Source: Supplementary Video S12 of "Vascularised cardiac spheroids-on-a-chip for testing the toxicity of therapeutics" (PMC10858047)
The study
The authors make spheroids from human iPSC-derived cardiomyocytes, primary human cardiac endothelial cells and cardiac fibroblasts (4:2:1, about 3,800 cells plated per spheroid). They embed them in fibrin gel in a microfluidic chip together with human umbilical vein endothelial cells (HUVECs), intended to form a vessel network, and use the chips to test drugs.

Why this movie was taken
It is the time-0 recording, before any drug, of a spheroid after 10 days in the chip. Later recordings in the set follow addition of 10 µM vandetanib, a tyrosine kinase inhibitor, in 0.1% DMSO to the side medium channels. The drug-test chips used HUVECs without added pericytes, put in at the same time as the spheroid. Bright-field microscopy, 10x objective, no fluorescent marker. The methods give 60 frames per second for filming; the playback rate of this file is not confirmed. No clock or scale bar is visible in the frames supplied.

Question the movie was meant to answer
What contractile activity, if any, does the embedded spheroid show before treatment, and at what rate?

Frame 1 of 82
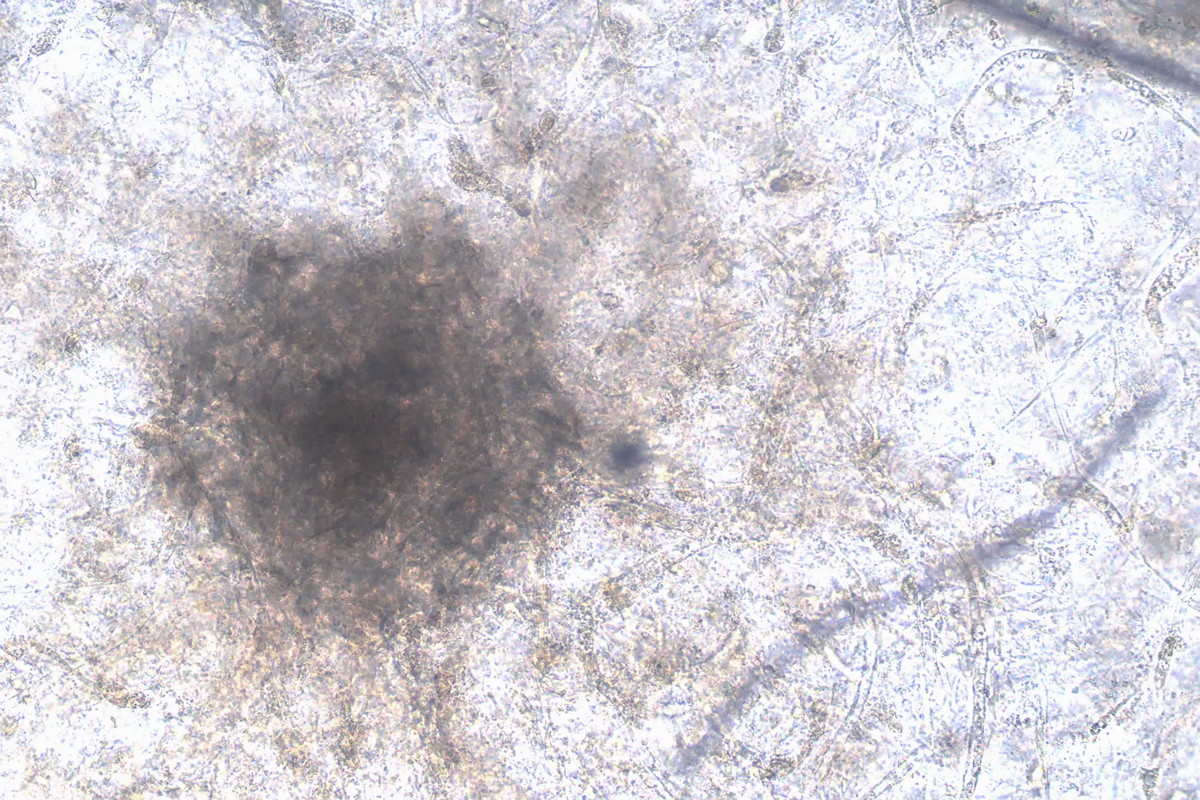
The spheroid is a small piece of engineered heart tissue, in which iPSC-derived cardiomyocytes supply the force while cardiac endothelial cells and fibroblasts supply paracrine support and matrix. In such tissue, spontaneously depolarising cardiomyocytes normally trigger their neighbours through gap junctions; calcium enters, the sarcoplasmic reticulum releases more, and actin-myosin sarcomeres shorten, so a well-coupled spheroid twitches as a unit and tugs on the surrounding fibrin. This recording sets the drug-free baseline for vandetanib, which inhibits VEGFR2, EGFR and RET and is known clinically to prolong the QT interval by blocking hERG potassium current, so it could affect both vessels and rhythm.

After 10 days in the chip, the spheroid keeps a compact core, thick enough to block most of the light, but its margin is ragged and grades into the gel, which suggests that cells have spread outward and bonded with the matrix. Around it, elongated cells and narrow, double-edged, curving tracks thread the fibrin; these are probably HUVEC cords or tubes, though without a marker neither their identity nor an open, perfused lumen can be confirmed. A single frame cannot show whether the cardiomyocytes are contracted, relaxed or quiescent; the test is whether the core and rim move inward and recoil together, repeatedly.

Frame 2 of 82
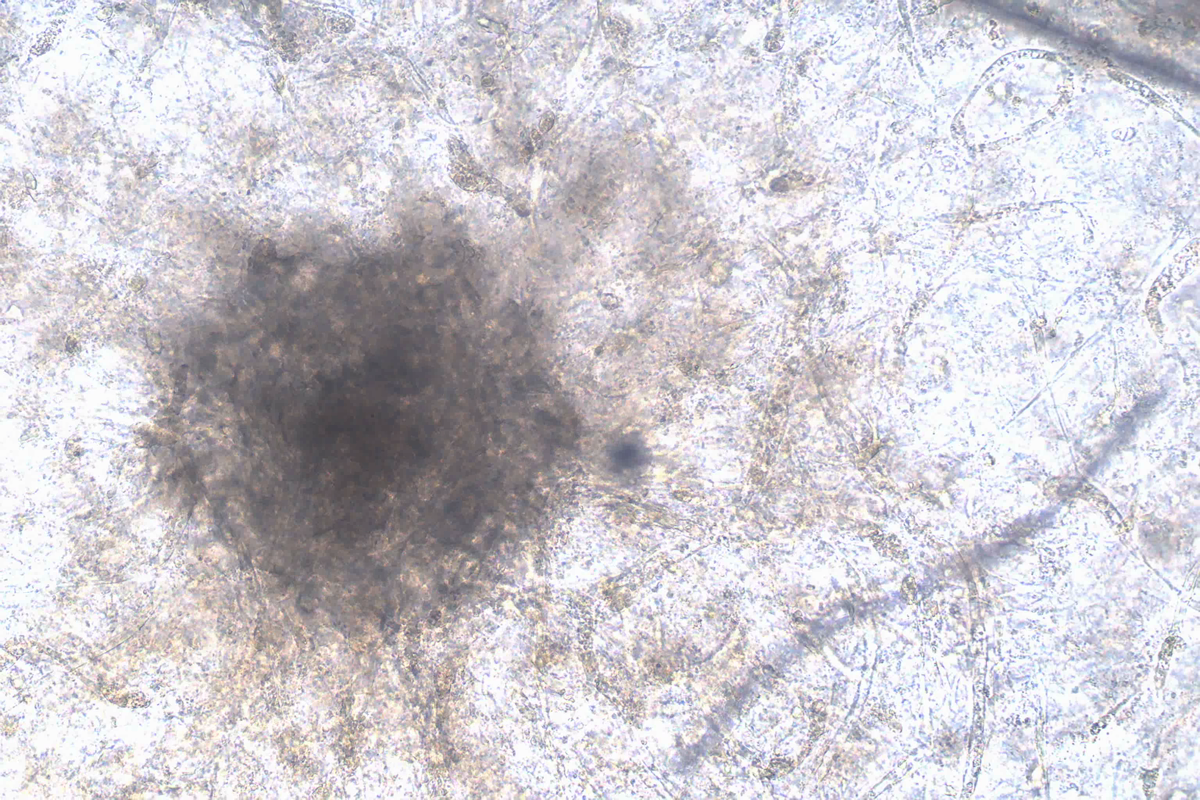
The spheroid contracts. Around most of its margin the tissue moves in toward the core between these two frames, by roughly 1% of its radius, while the core darkens by about 3% although the open gel keeps its brightness. The movement converges from the strand-bearing margin and both flanks, which stage drift could not produce, so the cardiomyocytes are probably shortening together as calcium releases the block on their actin and myosin. Packing cells closer, or thickening the tissue along the light path, would explain the darker and more even core, though some loss of fine detail could be focus.

The pull is uneven: the knobbed margin barely moves, perhaps because it is better anchored or holds fewer cardiomyocytes. The surrounding gel is drawn in too, out to about two spheroid radii from the centre, before the movement fades, so the fibrin and the cells in it are mechanically tied to the spheroid. The presumed HUVEC tracks farther out hardly shift. One contraction sets no rhythm; the tissue must recoil and contract again.

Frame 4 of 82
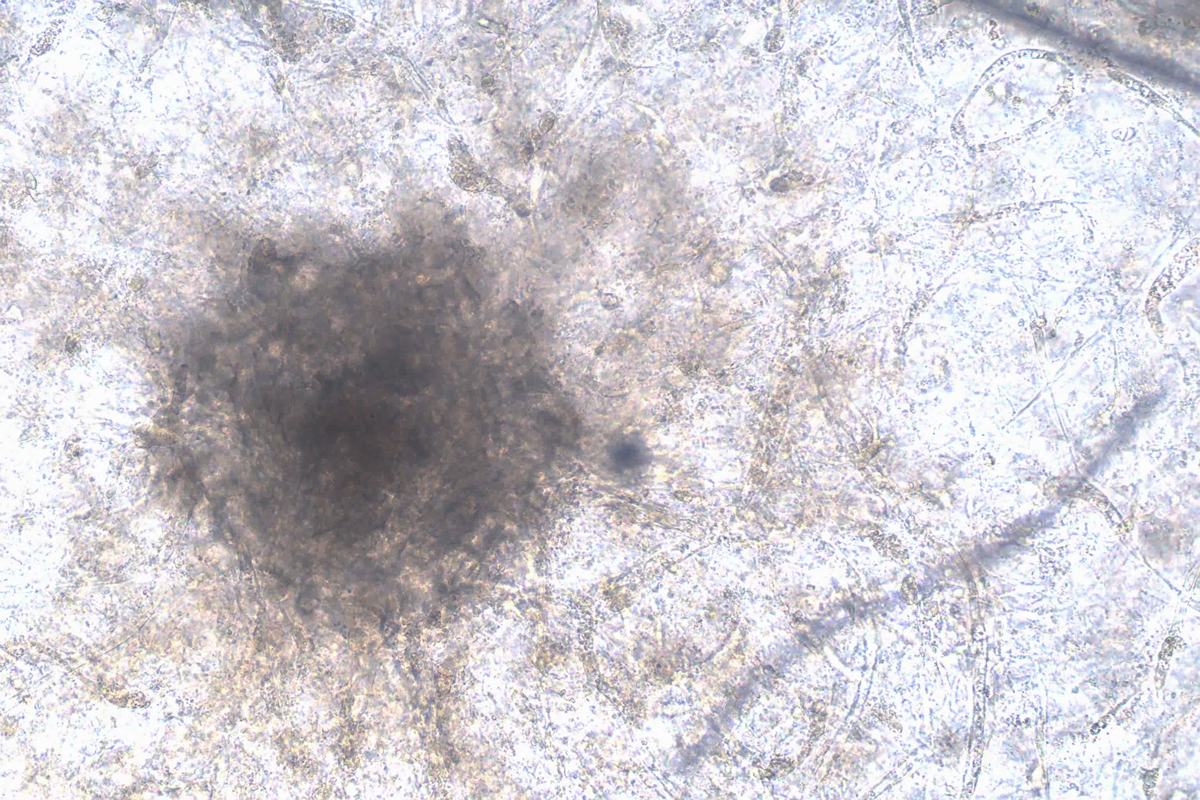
The spheroid is relaxing. Its margin and the strands running into the fibrin have moved back outward, recovering about a third of the inward displacement overall and about half along the strand-bearing margin, while the core brightens again. This recoil is what cardiac muscle does as calcium is pumped back into the sarcoplasmic reticulum and cross-bridges detach; stretched fibrin and matrix probably help by springing back.

The contraction was complete within a single frame step, but relaxation is not finished. The true length of the peak is uncertain, because frame 3 is almost a copy of frame 2 and so need not show a held contraction. Such repeated images also mean that the file does not preserve a full 60 separate images per second, so I cannot convert this interval into milliseconds. With one contraction and a partial recoil, there is still no rate.

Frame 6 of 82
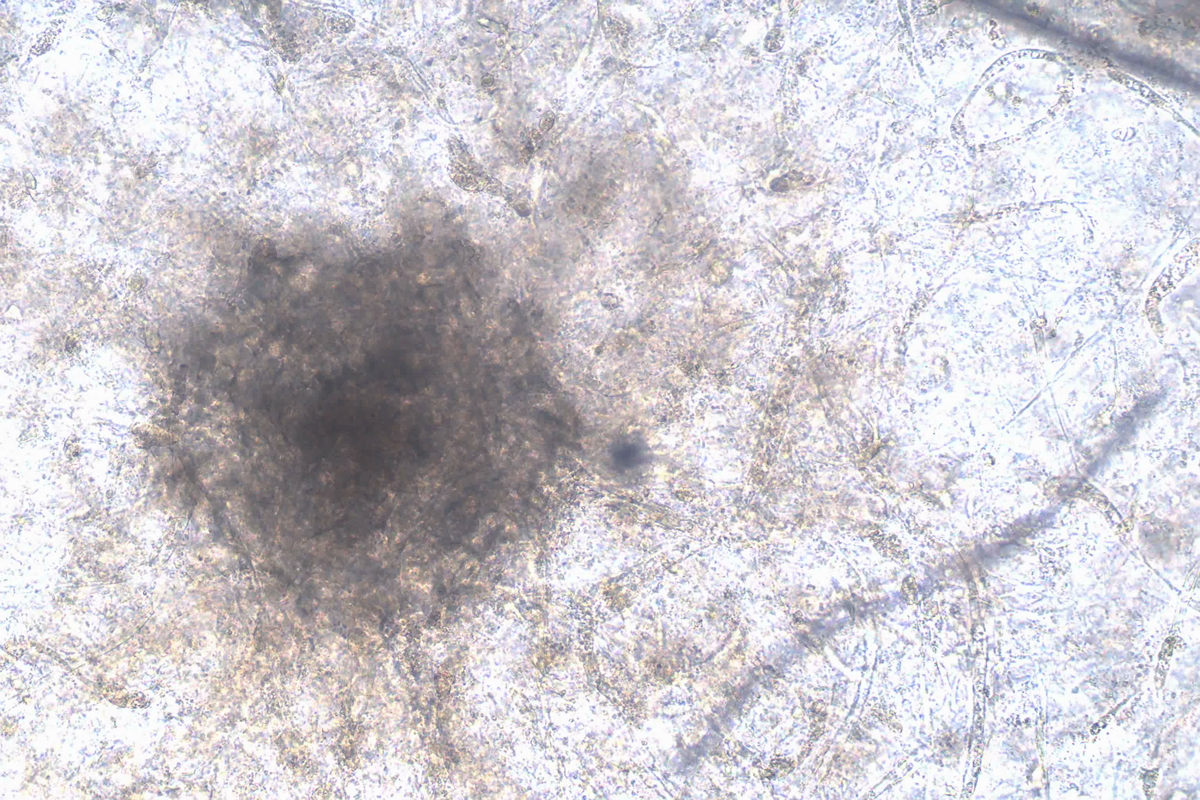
The spheroid finishes relaxing. Its lower half and side margins move outward, away from the core, and by frame 6 sit almost where they were before the contraction; the core has regained its earlier brightness and the fine bright grain at the strand-bearing margin is back. The presumed HUVEC tracks farther out again barely move.

One complete cycle has now been seen: a fast inward pull, then a slower return over about three frames. That asymmetry fits muscle, in which force rises quickly after calcium release and falls more slowly as calcium is cleared. The return to the same shape shows that the strain was elastic, with no slip or tearing at the border between spheroid and fibrin. A rate needs a second contraction.

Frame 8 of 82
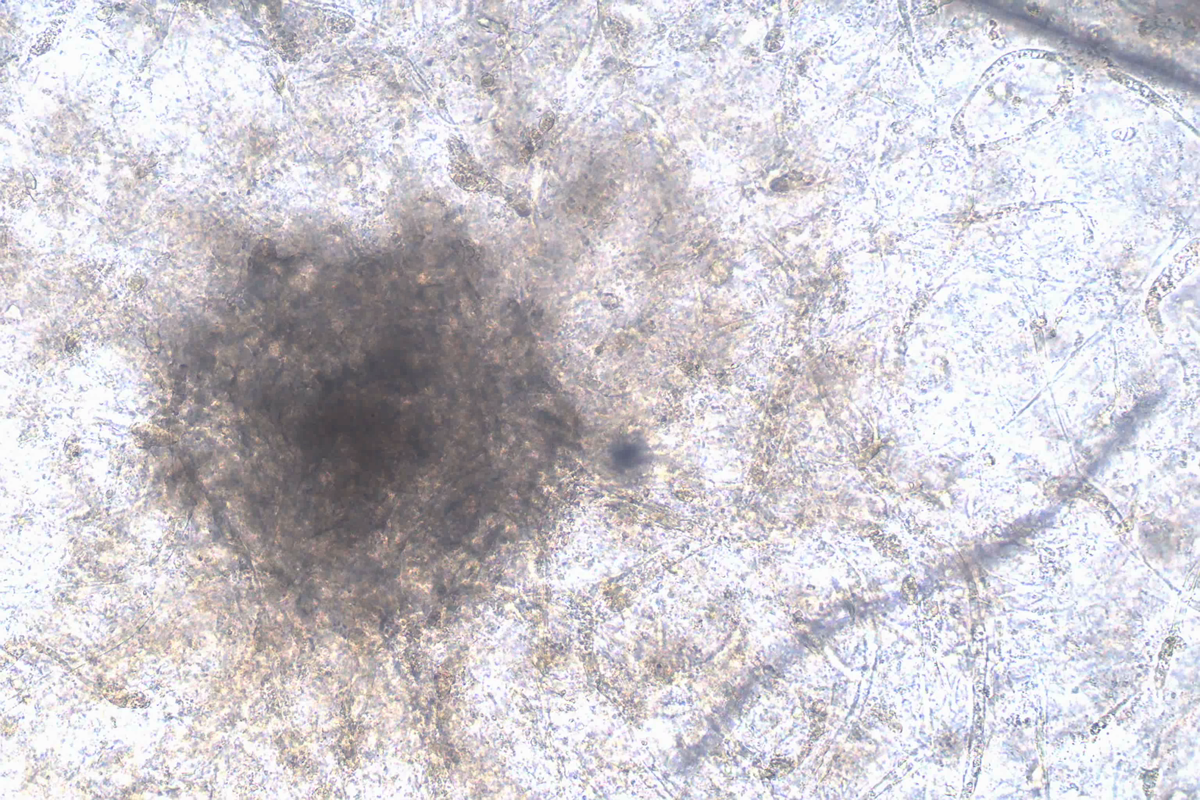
The spheroid rests. Its margin, core and the strands running into the fibrin stay in their relaxed positions over this interval, and the core keeps its brightness. The cardiomyocytes are probably in diastole, with cytosolic calcium low and few cross-bridges attached, while pacemaker currents in some of them bring the membrane back toward threshold; bright-field shows only the mechanical pause.

The resting shape is steady, with no creep inward or outward, so steady tension from fibroblasts and matrix is balanced against the gel between beats. Only one contraction has been seen so far, so no rate can be assigned.

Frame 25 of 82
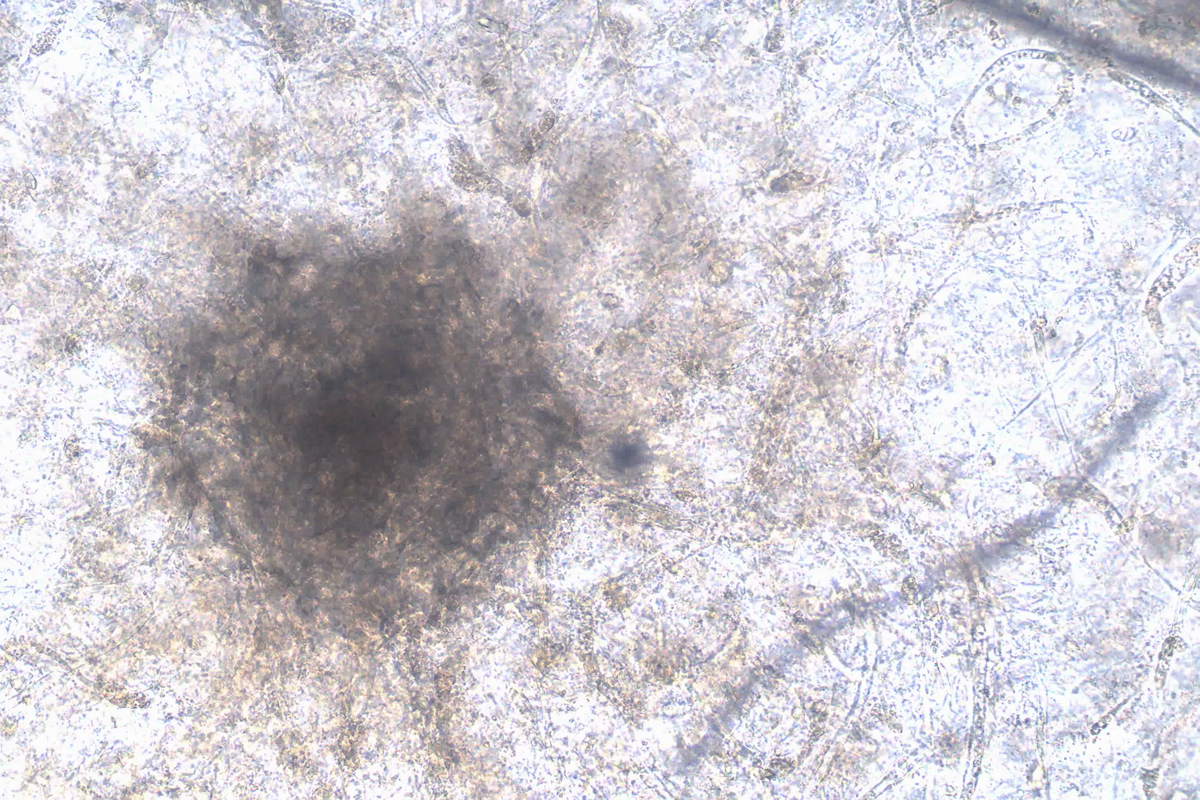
The spheroid beats three times in this interval, at frames 9, 16 and 23, and is relaxed again in frame 25. Each time the margin and the nearby gel draw in toward the core and recoil, and the core darkens briefly. The first two beats reach full size within one frame step, recover by more than half in the next frame and return fully over the following few; the third is preceded by a slight inward shift.

The seven-frame spacing is regular, so one dominant pacemaker region is probably driving well-coupled cardiomyocytes, each action potential triggering one calcium release and one shortening. The two flanks and the strand-bearing margin pull in within the same frame, so any conduction delay across the tissue is too short to see here; the knobbed margin remains the least mobile.

Seven frames per beat would be about 510 beats per minute if the file kept 60 frames per second, which human cardiomyocytes could not follow. The file's timing is therefore probably not the filming rate, and a true rate cannot be given yet.

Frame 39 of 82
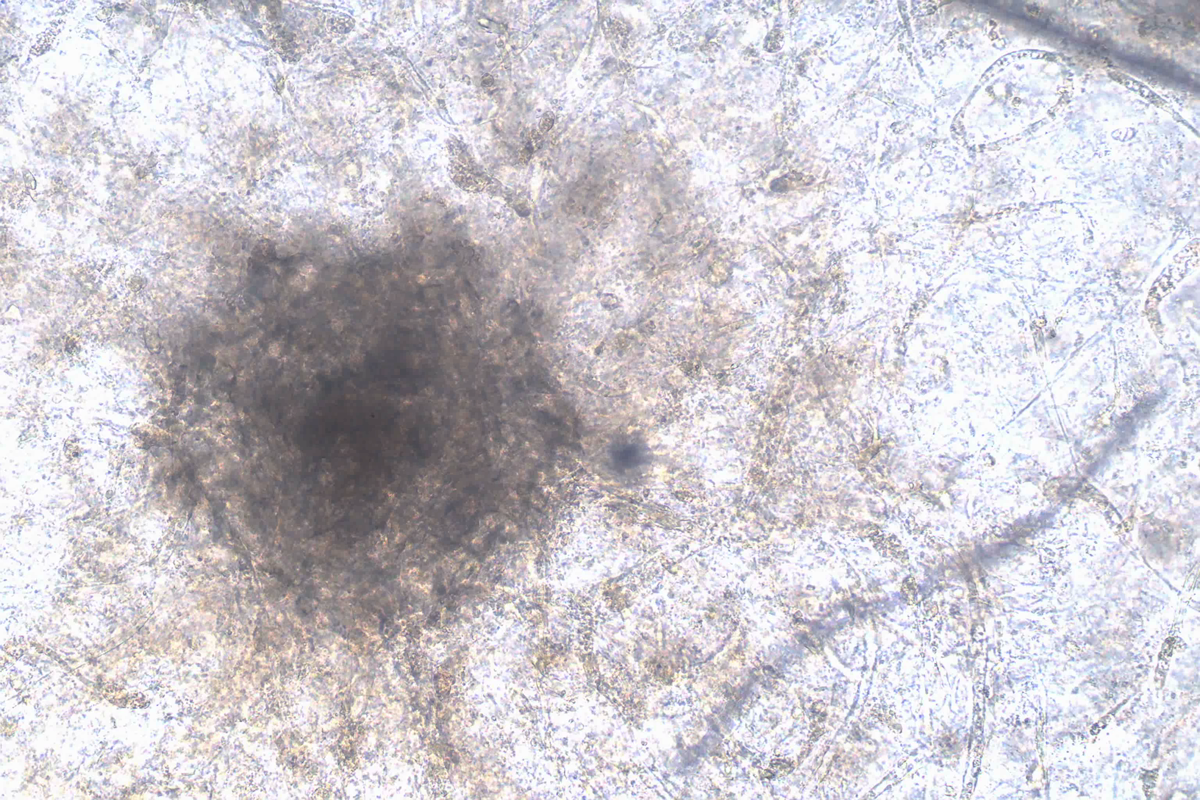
The spheroid beats twice more, around frames 28-30 and 35-37, and is back at rest in frame 39. Both contractions look shallower than most of the earlier ones, about two-thirds of the largest inward movement, and each spreads over three frames. The intervals stay at about six to seven frames, so the pacemaker has not changed its pace noticeably.

The smaller size need not mean weaker muscle. With so few images per beat, the camera may have caught the shoulders of these contractions and missed their peaks, which would make them look both lower and wider. A real dip in shortening, from slightly smaller calcium release, cannot be excluded. The tissue recoils completely after each, so there is no sign that resting tone is building or that the spheroid is losing its grip on the fibrin.

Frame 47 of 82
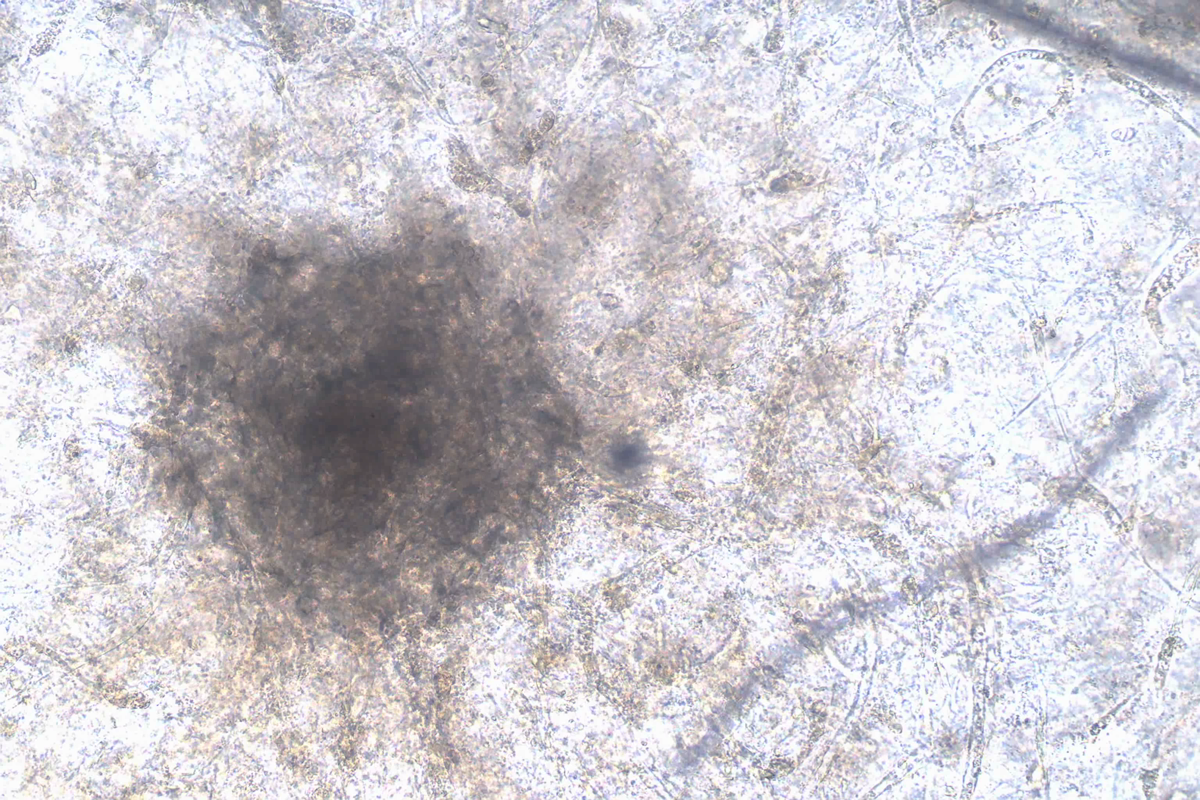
The spheroid beats once in this interval, at frame 42, and rests again through frame 47. The margin, the fine fibre-like lines crossing it and the nearby gel draw in sharply within one frame, have recovered about half the distance in frame 43 and are back by frame 44; the core darkens and brightens in step. The movement is again almost as large as the biggest earlier beats.

The fast inward pull and slower return repeat the earlier cycle, so the same process of calcium release, shortening and calcium removal is probably running at each beat. The presumed HUVEC tracks farther out shift only faintly, so the gel dissipates most of the pull with distance. Between beats the outline returns to the same place, so the cardiomyocytes relax fully and tone does not accumulate.

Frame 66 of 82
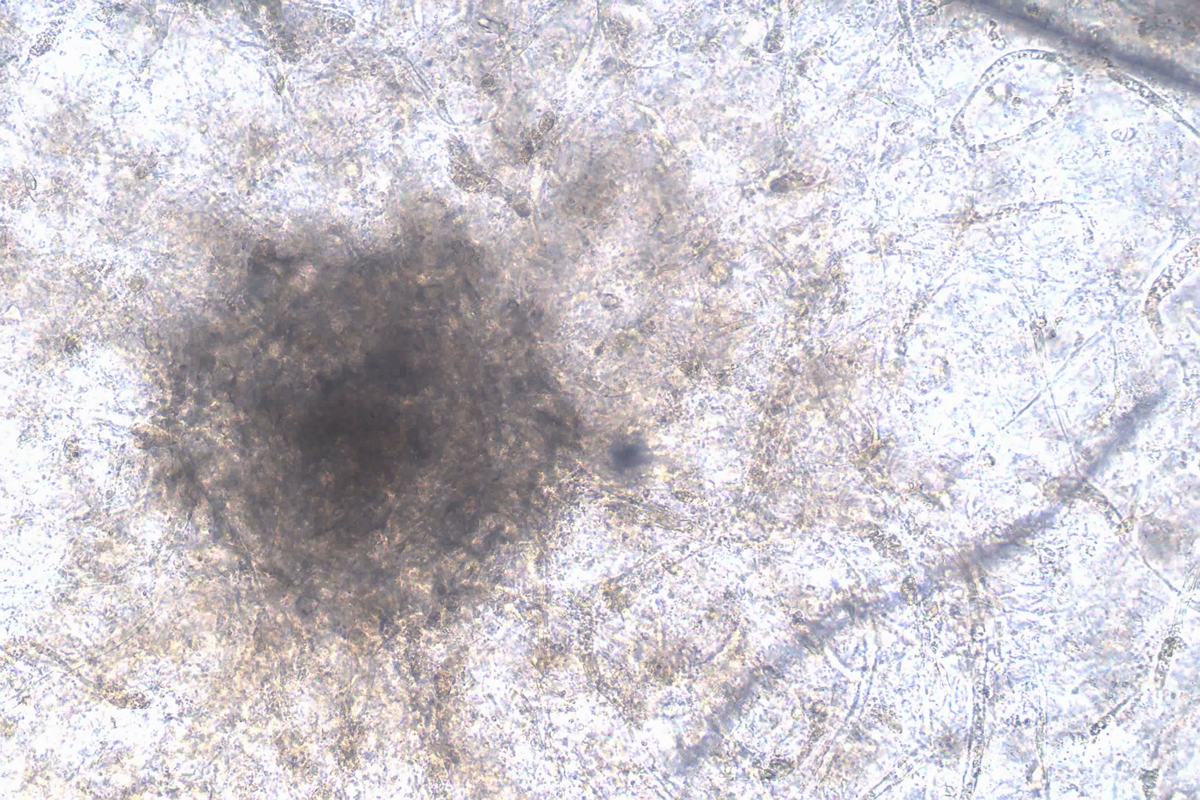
The spheroid beats three times, at frames 48-49, 55-56 and 62, and is relaxed in frame 66. Each contraction pulls the margin in by about 1% of the spheroid's radius, as far as the largest earlier ones, so the shallower pair before frame 39 did not begin a decline. The spacing remains about seven frames.

The surrounding fibrin moves with every beat. Its inward displacement stays nearly as large as the rim's out to about two spheroid radii from the centre, falls to about two-thirds by two and a half, and is faint beyond three, where the farther presumed HUVEC tracks lie. Cells in the nearer gel are therefore stretched and released at each beat. In other tissues endothelial cells respond to cyclic strain, but no such response is visible here.

The constant amplitude and interval suggest stable excitation and coupling rather than failing conduction. The count of frames between beats is firm; the beats per minute are not, because the file's frame rate is unconfirmed.

